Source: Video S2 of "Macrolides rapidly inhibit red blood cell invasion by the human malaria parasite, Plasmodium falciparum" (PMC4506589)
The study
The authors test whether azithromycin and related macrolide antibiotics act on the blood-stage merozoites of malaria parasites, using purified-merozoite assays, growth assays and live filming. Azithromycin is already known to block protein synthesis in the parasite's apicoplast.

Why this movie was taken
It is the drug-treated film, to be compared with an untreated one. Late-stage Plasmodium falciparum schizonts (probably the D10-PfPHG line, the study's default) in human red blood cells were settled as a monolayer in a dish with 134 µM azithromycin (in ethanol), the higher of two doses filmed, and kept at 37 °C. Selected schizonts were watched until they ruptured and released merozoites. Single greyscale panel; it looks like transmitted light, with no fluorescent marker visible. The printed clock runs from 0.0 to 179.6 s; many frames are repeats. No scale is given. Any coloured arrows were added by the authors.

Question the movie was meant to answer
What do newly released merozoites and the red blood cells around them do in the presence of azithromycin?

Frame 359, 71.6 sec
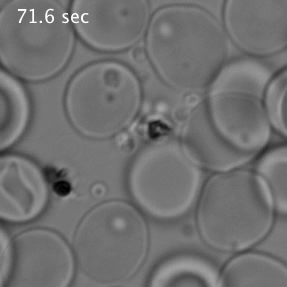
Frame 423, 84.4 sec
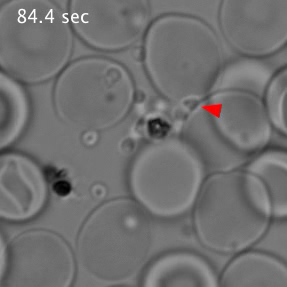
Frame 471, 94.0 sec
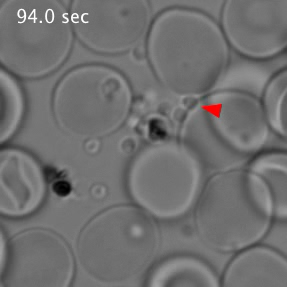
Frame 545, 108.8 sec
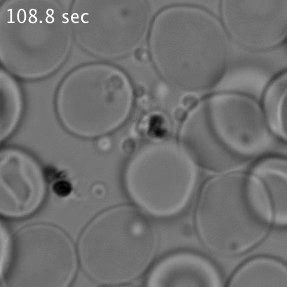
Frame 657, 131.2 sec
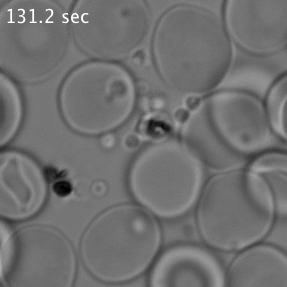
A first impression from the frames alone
The two attached merozoites keep a nearly constant angle between them (about 90°) while their host turns by tens of degrees. The notes use the intracellular ring to mark host rotation and are left unsure whether the tethers slip. The two surface parasites give a ring-free test. By eye, the angle between them at the host centre is about 88-95° at 66.4, 84.4, 102.4, 154.0, 164.0 and 174.4 s. Over the same time the right-flank parasite swings through roughly 45°, and the lower one keeps a similar distance from the rim. Independently sliding parasites, or parasites carried by flow, should not hold a fixed arc. Inference: each is bound to something that barely flows, such as receptors linked to the host membrane skeleton, so these attachments are firmer than 'weak and slipping', yet neither parasite goes on to invade. A stall with firm attachment is mechanistically different from failure to attach.

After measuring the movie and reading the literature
Two stalled malaria parasites turn with their cell
In one azithromycin-treated film, two malaria parasites stuck to one red cell stay about 89 degrees apart for nearly two minutes while the pair swings by about 50 degrees, so they seem held in place on the surface and yet neither enters.

What is missing comes first: this is one pair of merozoites on one red cell in one film. No solvent-only, heparin or enzyme-treated film is available, and the untreated film offers no host that turns enough for the same test. Cause, mechanism and any drug effect are therefore untested.

A merozoite must hold a red cell before it can enter. The first reader noticed that two merozoites on one ring-containing host keep about a right angle between them while the host turns, and argued that both are firmly anchored.

The geometry is real. Tracking each parasite from a single start, with one restart, gives a separation of 89.2 ± 2.3° over 240 frames while their common angle varies with sd 14.6°; the two correlate at 0.99. The straight distance between them, which needs no host outline, is 62.4 ± 1.7 px while its direction turns by about 55°. Change in separation stays near 3° for lags up to 58 s, while one parasite's own movement grows to 29°. Eye-read positions and a seed-free reading of the debris-free end agree. Other attempts were worse: a hand-seeded track was noisy, a ridge tracker failed in debris, and the template tracker lost one parasite near frame 650, leaving frames 649-703 to eye readings. The arc was not constant soon after the lower parasite arrived: about 102° at frame 163, 93° by 273.

Objects not on the host do not share the swing, and parasites fixed in the dish would swing too little. The internal ring shares the fast swings, supporting host rotation, but drifts about 45° against the pair. Ring movement or tilt is the easier reading; a joint slide is not fully excluded.

The mechanism goes further than the data. Attachment through a freely mobile receptor is unlikely, but the bound, about 0.001 µm²/s, is above published long-range band 3 mobility. Many weak bonds would hold a parasite as well as a skeleton anchor.

The paper already says that merozoites here attach but do not invade, and its arrow key includes attachment without release. It also states that treated merozoites failed to make sustained contact and tallies 13 of 16 contacts as contact-release; 2 contacts lasting about 109 s qualify that wording. Lasting attachment without entry is known with an antibody blocker, and attachment force has been measured. What is added is modest: a slip-free pair on one turning cell.

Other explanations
1. Many weak bonds to mobile receptors, slow through drag and not anchoring: about 50% as the molecular mechanism; this film cannot separate it from skeleton linkage. 
2. Pair sliding together over a host that turns less: about 7%. For: the ring's 45° drift. Against: shared fast swings and a fixed chord. 
3. Parasites fixed to dish or residual body while the host moves: under 2%; the chord itself turns by about 55° in image coordinates and the predicted swing is too small. 
4. Shared error of the host fit: under 2%; the chord needs no host fit. 
5. Bias from hand-placed seeds: under 3%; single-start and seed-free tracks agree. 
6. A swapped parasite in the untracked gap, frames 649-703: about 3%; frames viewed there look continuous and the arc is the same before and after.

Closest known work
Nearest, PMC4344246 (opened, passages read): live filming under several blockers; with anti-basigin antibody 81-128 merozoites per dose 'failed to invade but remained attached until the end of filming'. Same: lasting attachment without entry. Left as new: the no-slip arc between two parasites on a turning host, and azithromycin as the condition. 
PMC11449297 (opened): optical tweezers, mean detachment force 24 pN (NF54) and 36 pN (3D7), dependent on EBA and RH ligands, not MSP1. Same: strength of attachment. Differs: pulling force, not lateral slip; no macrolide in the passages read. 
PMC4687929 (opened): PfRh4-tail mutants attach but do not penetrate. 
PMC5012561 (opened): band 3 diffusion, used for scale only. 
PMC4184798 and PMC5333951: search openings only.

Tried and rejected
The ring as a rigid rotation marker: it drifts about 45° against the pair. The dark spot inside the host: it keeps about the same image position while the host moves, so it is most likely optical dust. Laboratory-fixed parasites, host translation and chance co-drift: rejected. Seed-free ridge tracking: failed in debris. Template tracking past about frame 650: lost the right parasite, replaced by a restart at 705. First null run crashed on missing values and was redone. Untreated film as a rotation control: hosts barely turn or change shape.

